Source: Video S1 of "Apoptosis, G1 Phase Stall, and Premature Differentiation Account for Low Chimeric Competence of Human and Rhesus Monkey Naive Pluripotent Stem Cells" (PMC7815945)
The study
The authors inject mouse, rhesus monkey or human pluripotent stem cells into early rabbit or cynomolgus monkey embryos and follow what becomes of the injected cells in the host.

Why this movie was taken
It follows mouse embryonic stem cells, used as the reference cell type. Ten GFP-expressing mouse cells (mESC-GFP), grown in serum/LIF, were injected into a rabbit embryo at the morula stage (embryonic day 2), which was then kept in culture and filmed live by two-photon microscopy. Green should be GFP, marking the injected cells and their descendants; the host carries no stated label, but fresh rabbit embryos are autofluorescent. The grey channel is not explained. Single panel. Follow-up is given as 48–72 h; frame interval, exact start time and scale are not given, and no clock or scale bar is seen in the first and last frames. In the last frame the lower part of the image is black, with no reason given.

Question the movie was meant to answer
What happens to the injected cells in number, position and signal while the host embryo is in culture?

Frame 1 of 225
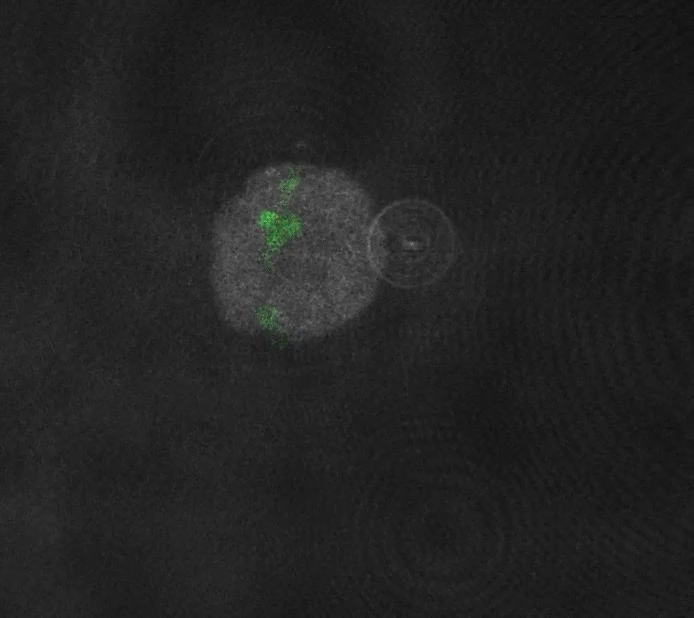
The host is a rabbit morula, a compact ball of blastomeres that have yet to commit fully to their fates. In rabbit embryos, outer cells normally become trophoblast and pump fluid inward to open the blastocoel, while inner cells form the inner cell mass, which gives rise to epiblast and primitive endoderm. Ten mouse ES cells have been placed among these blastomeres. In mouse hosts, ten such cells injected at the eight-cell stage can join the epiblast and crowd host cells out of it (PMC12273629). The experiment asks whether they can survive, multiply and take up that position in another species, where adhesion molecules, growth signals and developmental tempo may match less well.

At this point the embryo still looks like a solid, slightly lobed mass with no visible cavity, as expected before blastocoel formation. GFP marks the mouse cells as a brighter central cluster plus weaker patches near two opposite edges, so the injected cells are probably scattered rather than gathered in one group. Individual cells cannot be resolved, so I cannot confirm that all ten are present; weaker patches may lie deeper or out of focus, and host autofluorescence could add to them. Being within the embryo's outline shows placement, not yet integration. The ringed sphere beside the embryo carries no GFP, and its identity is unclear.

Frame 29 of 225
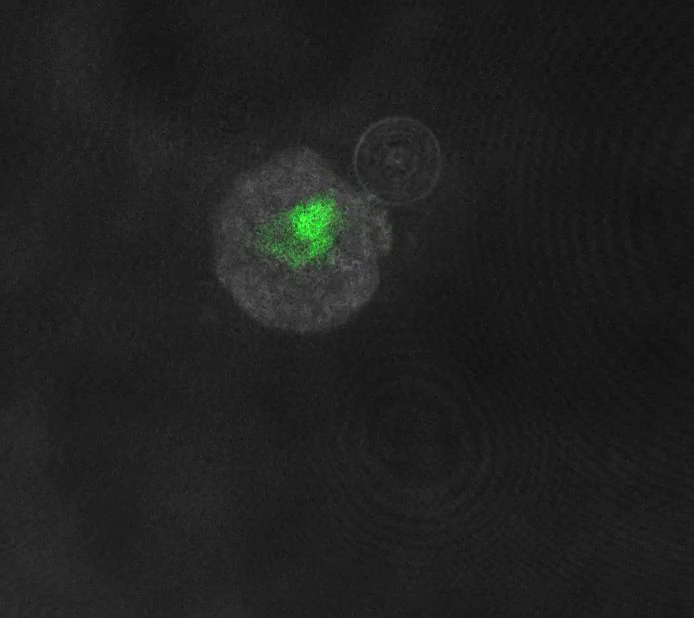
The mouse cells are gathering into one group inside the morula, and their total GFP signal is rising. The embryo first turns as a whole, carrying its GFP patches around together, so that early shift is not migration. The outlying patch then closes its gap with the main cluster, first linking to it as a faint bridge and finally merging into one broad, bright mass away from the host surface. Cadherin-based adhesion between mouse cells probably helps hold them together, while compaction and division of host blastomeres may push them inward. Turning in depth could also make separate cells overlap.

The larger, brighter mass suggests that the cells survive and are probably beginning to multiply. If the frames evenly span 48–72 h, about 6–9 h have passed, time for roughly half a typical mouse ES cell cycle or a little more, so GFP accumulation or better focus may contribute. The host has not enlarged and shows no cavity, so blastocoel formation is not yet visible.

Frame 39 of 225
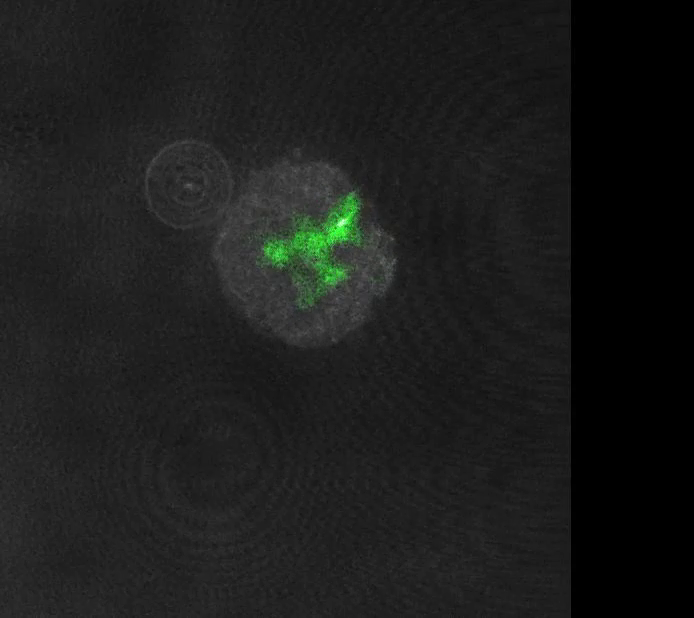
The mouse cells have opened from a compact mass into a connected, branching network, probably by spreading into the narrow spaces between host blastomeres. One arm lengthens first, reaching almost to the host's edge beside a surface notch. Shorter branches then sharpen on the opposite side, with dark gaps between them that probably hold unlabelled host cells. ES cells can squeeze along such contacts, while blastomere shape changes and divisions could also draw the group apart; a tilt of the embryo may expose some arms. The earlier merger may therefore have been partly overlap in depth.

GFP covers about 40% more area, which fits survival and some division, but about 2–3 h on the even-spacing estimate is too short for the population to double. A small spot within the long arm is bright in both channels and could be a dying cell or debris. The host still shows no cavity. The ringed sphere passes across the embryo without deforming it, so it is probably a separate object.

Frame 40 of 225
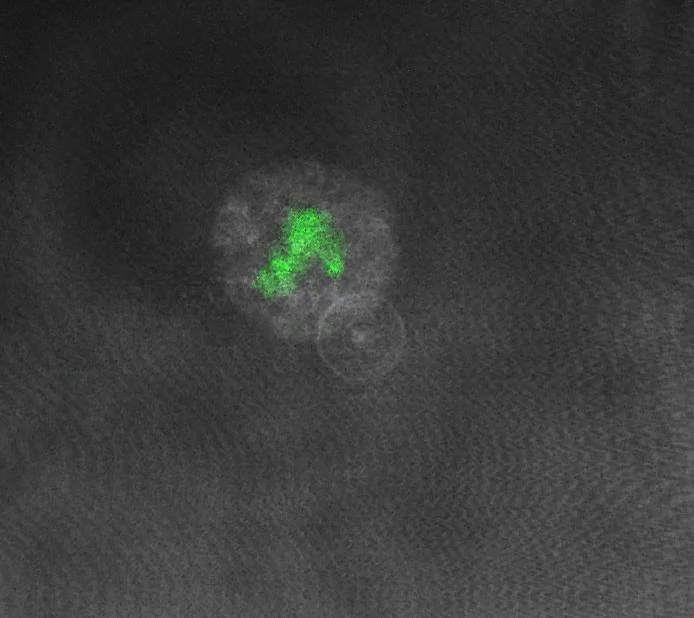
The mouse cells probably did not rearrange this much in one step. The recording most likely paused and resumed on a turned or refocused embryo, because the background changes and the ringed sphere jumps to the opposite side of the host at the same moment. From this new view the GFP-positive cells still form one connected group, now a bent band with two unequal arms around unlabelled space, probably host blastomeres. A rim of host tissue surrounds the group, and the arm that nearly reached the host's edge is no longer visible. This weakens the earlier reading of active spreading, since viewing angle clearly shapes the apparent branches.

The GFP signal remains strong, so the injected population persists, but its changed outline cannot show growth or loss. The spot bright in both channels is gone from view, leaving its identity open. The host is about the same size, with no clear cavity, so it still appears to be before blastocoel expansion. Any pause also makes the earlier even-spacing time estimates less reliable.

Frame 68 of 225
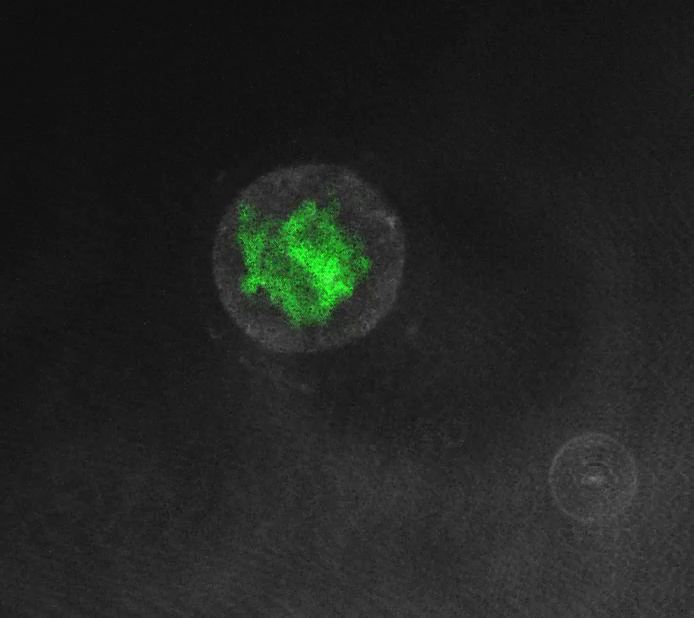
The injected mouse cells are probably multiplying and spreading through the host's interior while the rabbit cells seal around them. The GFP-positive group changes shape abruptly at first, probably because the embryo turns again. It then broadens steadily, extends short projections, and comes to fill much of the centre. Small outlying GFP spots appear around it, and by the end most of the signal forms one patchy mass. Division, dispersal between host cells and better focus could each contribute, so the larger area cannot be read as a cell count.

Meanwhile the host loses its surface lobe and becomes nearly round, with a smooth, distinct rim and a darker interior. This fits tightening of the outer cells into an epithelium, the step that lets them trap pumped fluid. Early fluid accumulation is possible, but the embryo has barely enlarged and no clear cavity is visible. The GFP mass, near the surface on one side earlier, now has host tissue around it in this view, which fits an inner position but does not show epiblast identity.

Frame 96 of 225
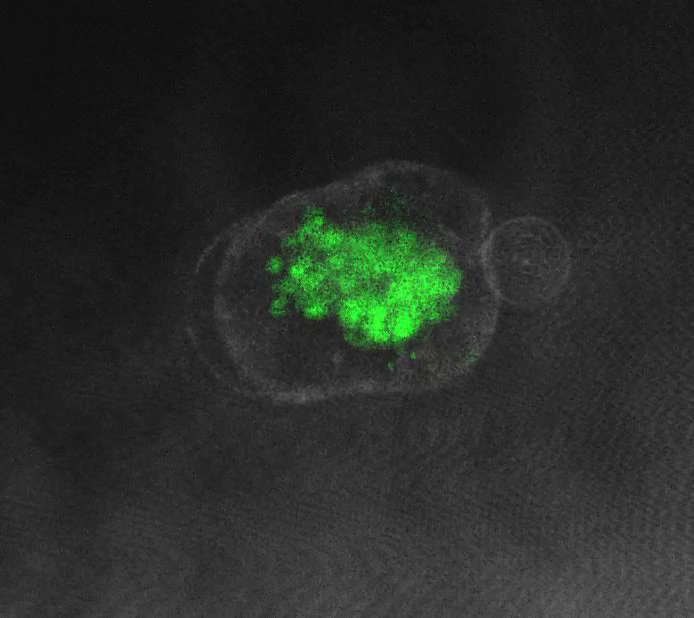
The host has probably formed its blastocoel and begun to hatch, while the mouse cells within it have likely multiplied. Outer rabbit cells normally pump ions inward and water follows, stretching the wall. Here the embryo first swells slowly as a near-sphere, by about a fifth in diameter, and flattens on one side. Then, within a few frames, it bulges out on that flattened side and becomes elongated with a shallow waist, a thinner-looking wall and a dark GFP-free space beside the mouse cells. Nested arcs separate from it at the opposite end. This fits an expanding blastocyst pushing out through an opening in its coat and leaving the coat behind; turning could add to the shape change.

The GFP mass broadens by about half and now shows many rounded units at its margin, probably individual cells and apparently more than the ten injected, which strengthens the case for division. They remain mostly clustered inside the host wall, so the swelling has not dispersed them. A few small separate GFP spots near the wall could be stray cells or fragments of dying ones. Position alone does not show that the cluster has joined the epiblast.

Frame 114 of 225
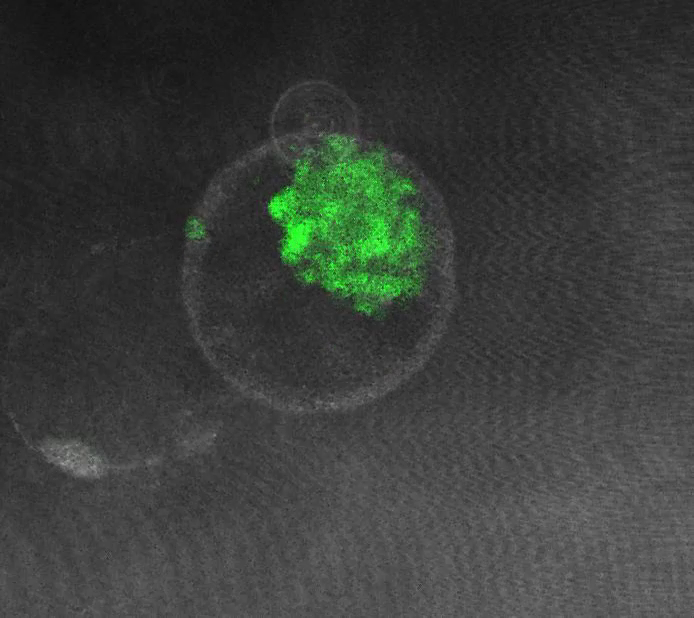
The host is now clearly a blastocyst: its outer cells have trapped enough fluid to inflate a large cavity, with the mouse cells gathered to one side. The embryo rounds up and swells by about a third to its widest, then contracts stepwise to about 70% of that diameter while its wall looks thicker. If it stays in focus, about two-thirds of its volume has gone. The stray GFP spot on the wall stays sharp during the first steps, so a shift of focal plane is not the main cause. In the last frame the diameter is back to about four-fifths of the maximum, but the view changes there. Blastocysts elsewhere collapse this way when the trophoblast seal leaks, then often refill; the cause here is unknown.

The earlier nested arcs have opened into a thin-walled sac beside the embryo, holding a rounded GFP-negative body that later flattens against its wall. This is probably the shed coat with excluded host cells inside, as after hatching, although a trophoblast outpocketing remains possible.

The mouse cells lengthen along the wall during expansion and become rounder as the host contracts, staying cohesive without clear further growth. Their one-sided position resembles an inner cell mass. A few separate GFP units appear in the cavity, and one settles at the wall beside the sac and persists there, probably a stray cell.

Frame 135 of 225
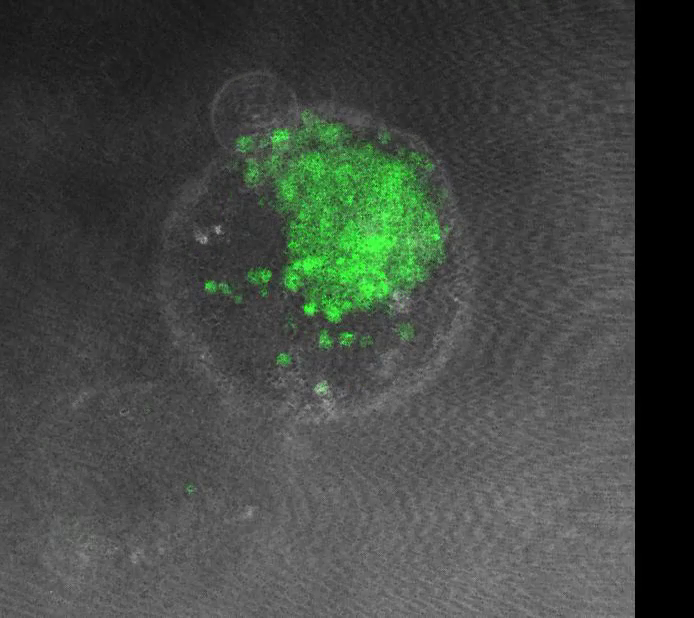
The host blastocyst refills and deflates again, so its outer epithelium probably leaks and reseals in cycles. Its diameter rises by about a quarter, nearly to its earlier maximum, then falls by about a fifth in two frames, recovers within three, falls again and partly recovers. These dips are close in size to the earlier contraction. The wall becomes uneven during the second dip, as expected if fluid is lost, but the view also changes during the first, which could exaggerate it. In human blastocysts, those with fewer trophoblast cells for their size contract more often (PMC6334947); whether that applies here is unknown.

The mouse cells stay as one mass on the same side. It shrinks slightly in area, then broadens by more than half late on, partly with the change of view, so this cannot be read as growth alone. Rounded GFP-positive units then increase step by step across the cavity, from one or two to about a dozen, appearing first close to the mass and then farther out. They are probably single mouse cells loosening from the cluster, as poorly integrated cells might, or spreading along the inner wall; some could be dying fragments, and a changed focal plane may have revealed some already there.

The sac's wall meets the embryo's edge, which fits an emptied coat still attached, and a small GFP spot now lies outside the embryo near the sac. The stray spot at the wall fades within the first few frames.

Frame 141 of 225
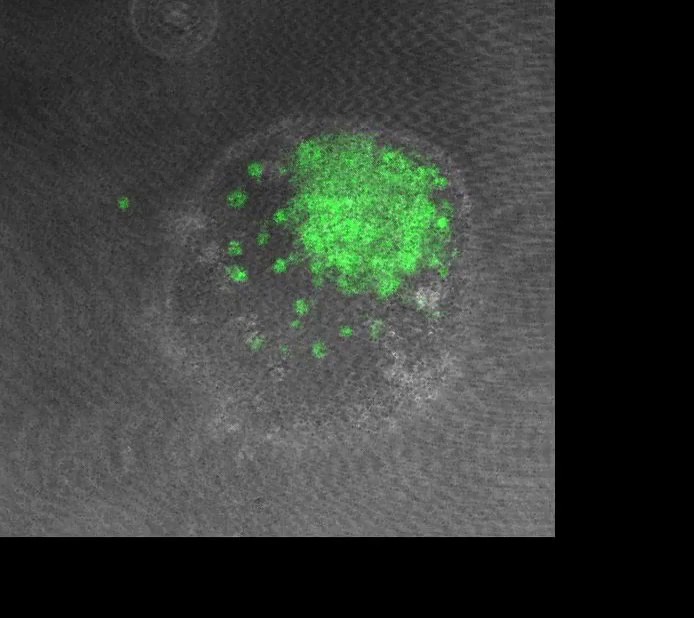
The mouse cells now exist as two populations: a cohesive mass on one side of the host, which becomes rounder with no clear growth, and a dozen or more rounded units loose across the cavity. These units persist and change places between frames, so they are not a one-off focus effect. They crowd toward the mass when the host is smallest and spread out again as it widens. Weak adhesion to the mass or host probably leaves them mobile, though some may be dying.

One GFP-positive unit appears progressively nearer the wall, then at it, then clearly outside. It may have escaped through a gap in the host epithelium, but a spot drifting above or below could look the same.

The host's diameter dips about 10% twice and partly recovers, which fits small leaks and refilling, although blur and turning limit this reading. Its wall opposite the mass becomes granular, probably host epithelium seen face-on or thickened. The ringed sphere moves away intact, confirming it is separate, while the sac fades from view.

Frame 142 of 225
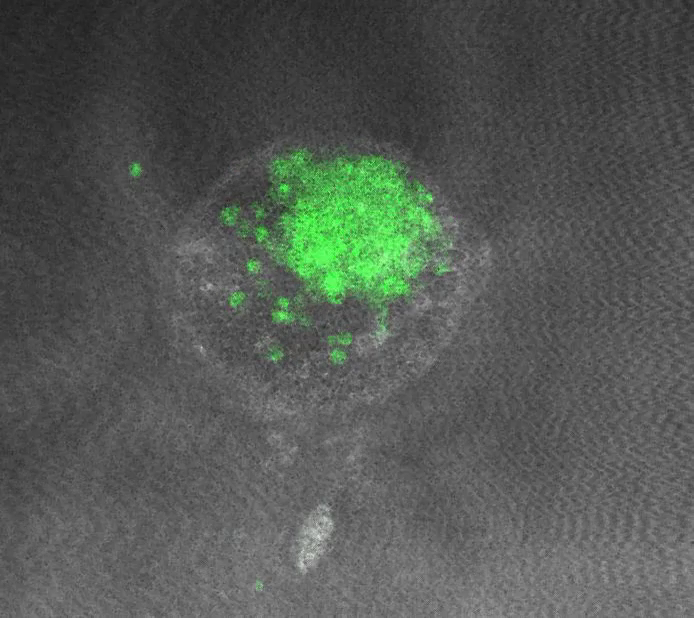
The mouse cells keep the same two-population arrangement, with a cohesive mass on one side of the host and about a dozen loose units across the cavity. The recorded field changes at this step, so the recording may have paused, and small shifts among the units cannot be read as migration. The mass has a similar area, which gives no evidence of rapid growth or loss.

A GFP-positive unit still lies well outside the host wall, which favours a cell or fragment that is truly outside the embryo, though not how it got there. A tiny GFP spot and an elongated GFP-negative body lie beyond the wall opposite the mass. The spot is probably the one seen earlier near the sac, and the body resembles the one that had lain against the sac's wall, so both are probably contents of the shed coat rather than newly released material.

The host looks flatter, and a thick granular band now borders a smaller dark cavity. Its epithelium has probably relaxed and thickened after partial fluid loss, but an oblique view could look similar.

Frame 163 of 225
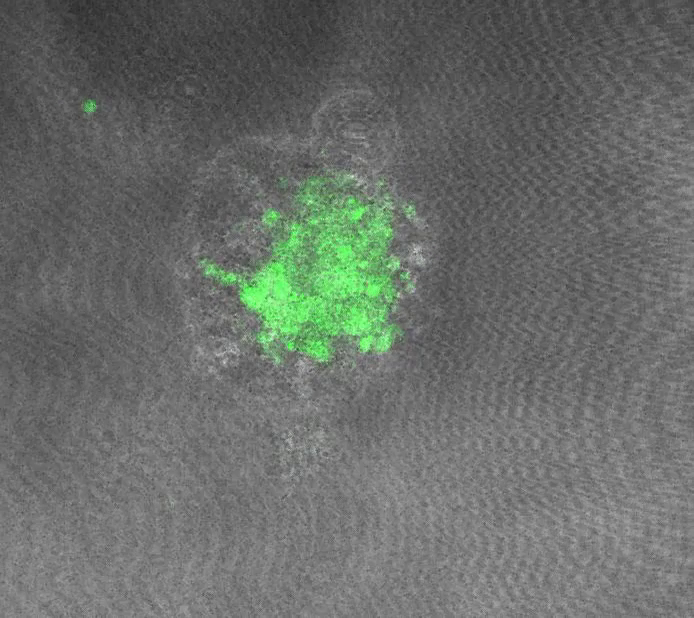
The host blastocyst has probably collapsed again, bringing the loose mouse cells back against the main mass. Its width falls by about a fifth. The embryo is no smaller than in its earlier contractions, but the mouse mass now takes up more of it, and no open cavity remains clear. The wall becomes ragged and granular, so the epithelium is probably leaking or failing to pump, though blur hides much of its edge.

Most loose GFP-positive units disappear from the former cavity as it shrinks, so they were probably pressed against the mass rather than lost. The mass then changes from smooth and round to lumpy, with patchier GFP and a short chain of units reaching toward the wall. Its area changes little, so it dominates the embryo mainly because the host has shrunk. Loosening, turning or cell damage could explain the uneven outline.

The GFP-negative body comes up against the host wall, then becomes fainter and more granular and lies just beyond it by the end, so it is not shown to join the embryo. A ringed sphere now sits at the host's edge, either the earlier object returning or a host bleb. One GFP spot stays outside, farther away.

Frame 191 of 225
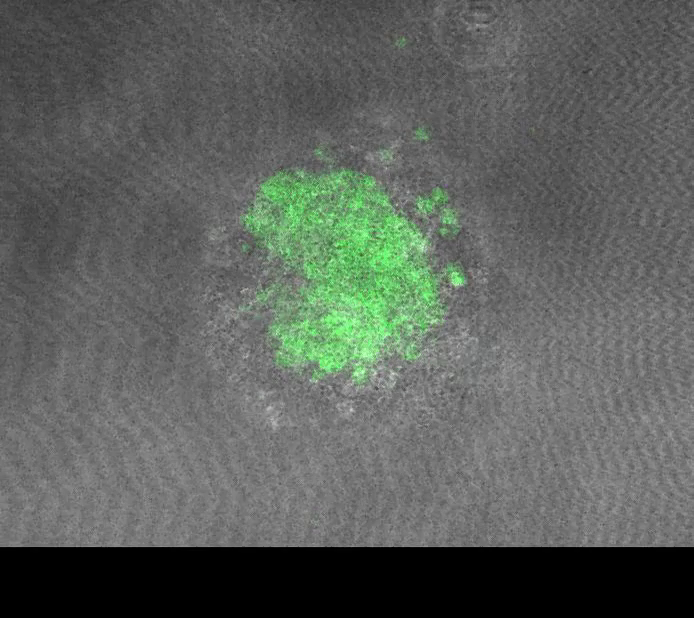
The mouse cells survive the host's collapse and may keep multiplying, while the rabbit blastocyst has not yet re-formed a clear cavity. The GFP-positive mass enlarges by about a third, mostly in the first half of the interval, and its patchy signal becomes more even. Its average brightness falls, so summed GFP rises only about 15%; flattening or a change of focus could therefore explain much of the increase. The earlier suggestion of cell damage is weaker, but a hollow GFP-edged ring bulges briefly from the mass, which could be a bleb or a vacuolated, failing cell. Late on, the mass becomes bean-shaped, with a notch that may hold host cells or simply reflect turning.

The host broadens by roughly a tenth but remains a blurred, granular rim around the mass. In places a curved rim stands off from the mass across a narrow GFP-free gap, so some fluid may be held there. Full refilling would have opened a wider dark space, as it did before. The chain of mouse cells breaks into separate units and disappears, while a few loose units stand out on the opposite side by the end, so some cells remain weakly attached. Faint GFP spots also lie beyond the rim.

The ringed sphere moves off intact, so it was not a host bleb. The GFP-negative body can no longer be told apart from the rim.

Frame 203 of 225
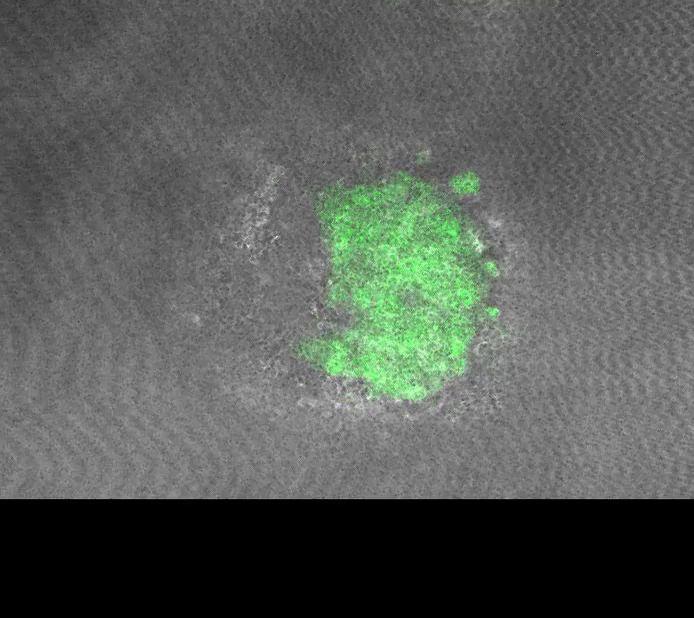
The host widens again around the mouse cells, which hold together as one large GFP-positive mass with no clear sign of further growth. The mass changes from bean-shaped to blocky and then to an oval of similar area, and a short lobe of mouse cells forms at one end and persists. Turning could produce much of this change, as could cells shifting their contacts.

A small round GFP-poor spot appears inside the mass midway and fades by the end. It could be a trapped host cell, a small lumen or a dim mouse cell. Along one side, a few loose GFP-positive units briefly seem to join the mass and then stand apart again, which fits weak adhesion, although overlap in depth could mimic it.

The host's width increases by about a fifth, close to its earlier maximum, and the gain lies mostly in the GFP-free space opposite these units. The mouse cells thus come to lie on one side once more. This fits partial refilling of the blastocoel by a host epithelium that can still hold some fluid. The space stays granular and its edge is blurred, so a fully restored cavity is not shown.

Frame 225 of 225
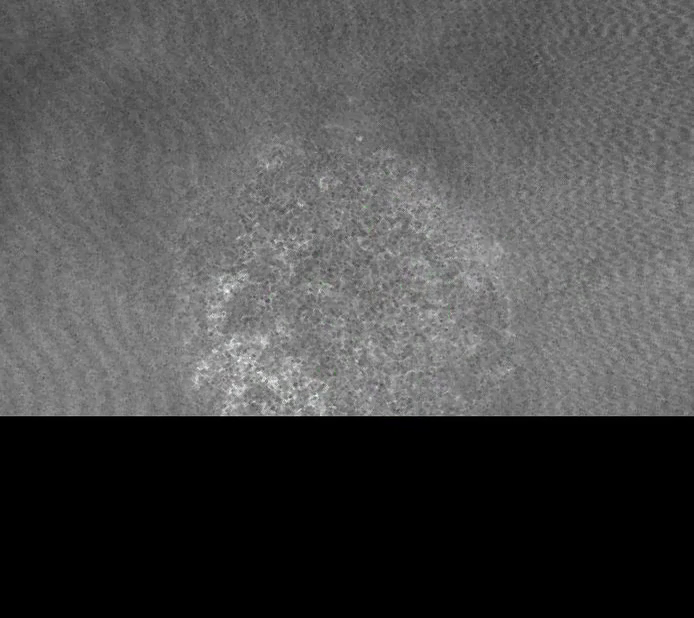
The mouse cells stay alive as one cohesive mass on one side of the host up to the next-to-last frame, with no fall in GFP. All GFP is then absent from the final frame alone. This is probably a missing GFP signal in the recording rather than death: the host outline and its granular clumps match the frame before closely, so the plane has hardly moved, and lysis would hardly clear every cell at once without a faint trace. A small change of focus cannot be wholly excluded.

Before that, the mass becomes longer and narrower, and its side lobe extends, thins and then drops out of view as the view changes, leaving only faint separate units, so the lobe did not persist as a stable arm. Weak adhesion or turning could explain this. The mass finally runs to the edge of the recorded area, so its full length is not seen. A bright unit on the side away from the GFP-free space remains separate to the end.

The host dips briefly in width and recovers to near its widest, and the GFP-free space gains a clearer curved border. This supports partial refilling, although granular host tissue crowds one end of the space. The last clear view therefore supports survival and probable multiplication of the mouse cells within the host, but neither their final number nor epiblast identity.

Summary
Mouse ES cells survived inside a rabbit embryo and probably multiplied, while the host built a blastocyst, hatched, and repeatedly lost and regained cavity fluid. Outer rabbit cells normally seal into an epithelium and pump fluid inward; the injected cells must adhere inside and divide as this happens. Times assume even spacing over 48–72 h, and probable recording pauses make them rough. At frame 1, GFP marked a small cluster and weaker patches in a morula without a cavity. By frame 40 (8–13 h) the mouse cells formed one connected group, and by frame 68 (14–22 h) they filled much of the centre of a rounder host. The host expanded and probably left its coat around frames 93–108 (20–34 h), contracted to about 70% of its widest diameter by frame 113, and refilled by frame 127 (27–40 h). Further dips followed, with the mouse cells massed on one side and others loose across the cavity. By frame 163 (35–52 h) no clear cavity remained, but the host then widened again, to near its earlier maximum by frame 203 (43–65 h), probably with partial refilling. The mouse cells persisted as a cohesive mass through frame 224; GFP is absent only from the final frame, probably a gap in recording it.

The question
The movie answers partly. The injected cells persist and probably increase: GFP grows from small patches (frame 1) to a connected group (frame 40) and then a large mass with many rounded units (frames 96–135), although cells cannot be counted and area depends on focus and turning. They end up mainly together inside the host, to one side of the cavity while it is open (frames 114–135) and again late (frames 203–224), with some loose units and a GFP spot outside (frames 135–163). Signal stays strong to frame 224; its absence in frame 225 is not evidence of loss. An inner-cell-mass-like position does not show epiblast identity or functional integration.

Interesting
First, the host contracts and refills several times (frames 108–140), loses a clear cavity (frame 163), and widens again (frames 191–224). The large mouse mass might strain the trophoblast seal or leave too few trophoblast cells; human blastocysts with fewer such cells for their size contract more often (PMC6334947). Culture, injection damage or light exposure could do the same, and in a companion recording a host holding few donor cells also appears to shrink and refill. I am fairly confident of the first contraction, not its cause. Film uninjected, sham-injected and dose-varied embryos, and stain tight junctions.

Second, some mouse cells stay cohesive while others appear loose in the cavity, increasing stepwise (frames 129–142). This could reflect weak adhesion to rabbit cells, crowding or death. I am moderately sure they are separate, unsure why. Track them in three dimensions with a nuclear marker and a death dye, and compare cadherins in both species.

Third, a GFP-positive unit appears to cross the host wall around frames 135–141, and one stays outside later (frame 163). Cells or fragments may escape through epithelial gaps. Confidence in crossing is low, since projection could mimic it. Image full volumes with a labelled host membrane.

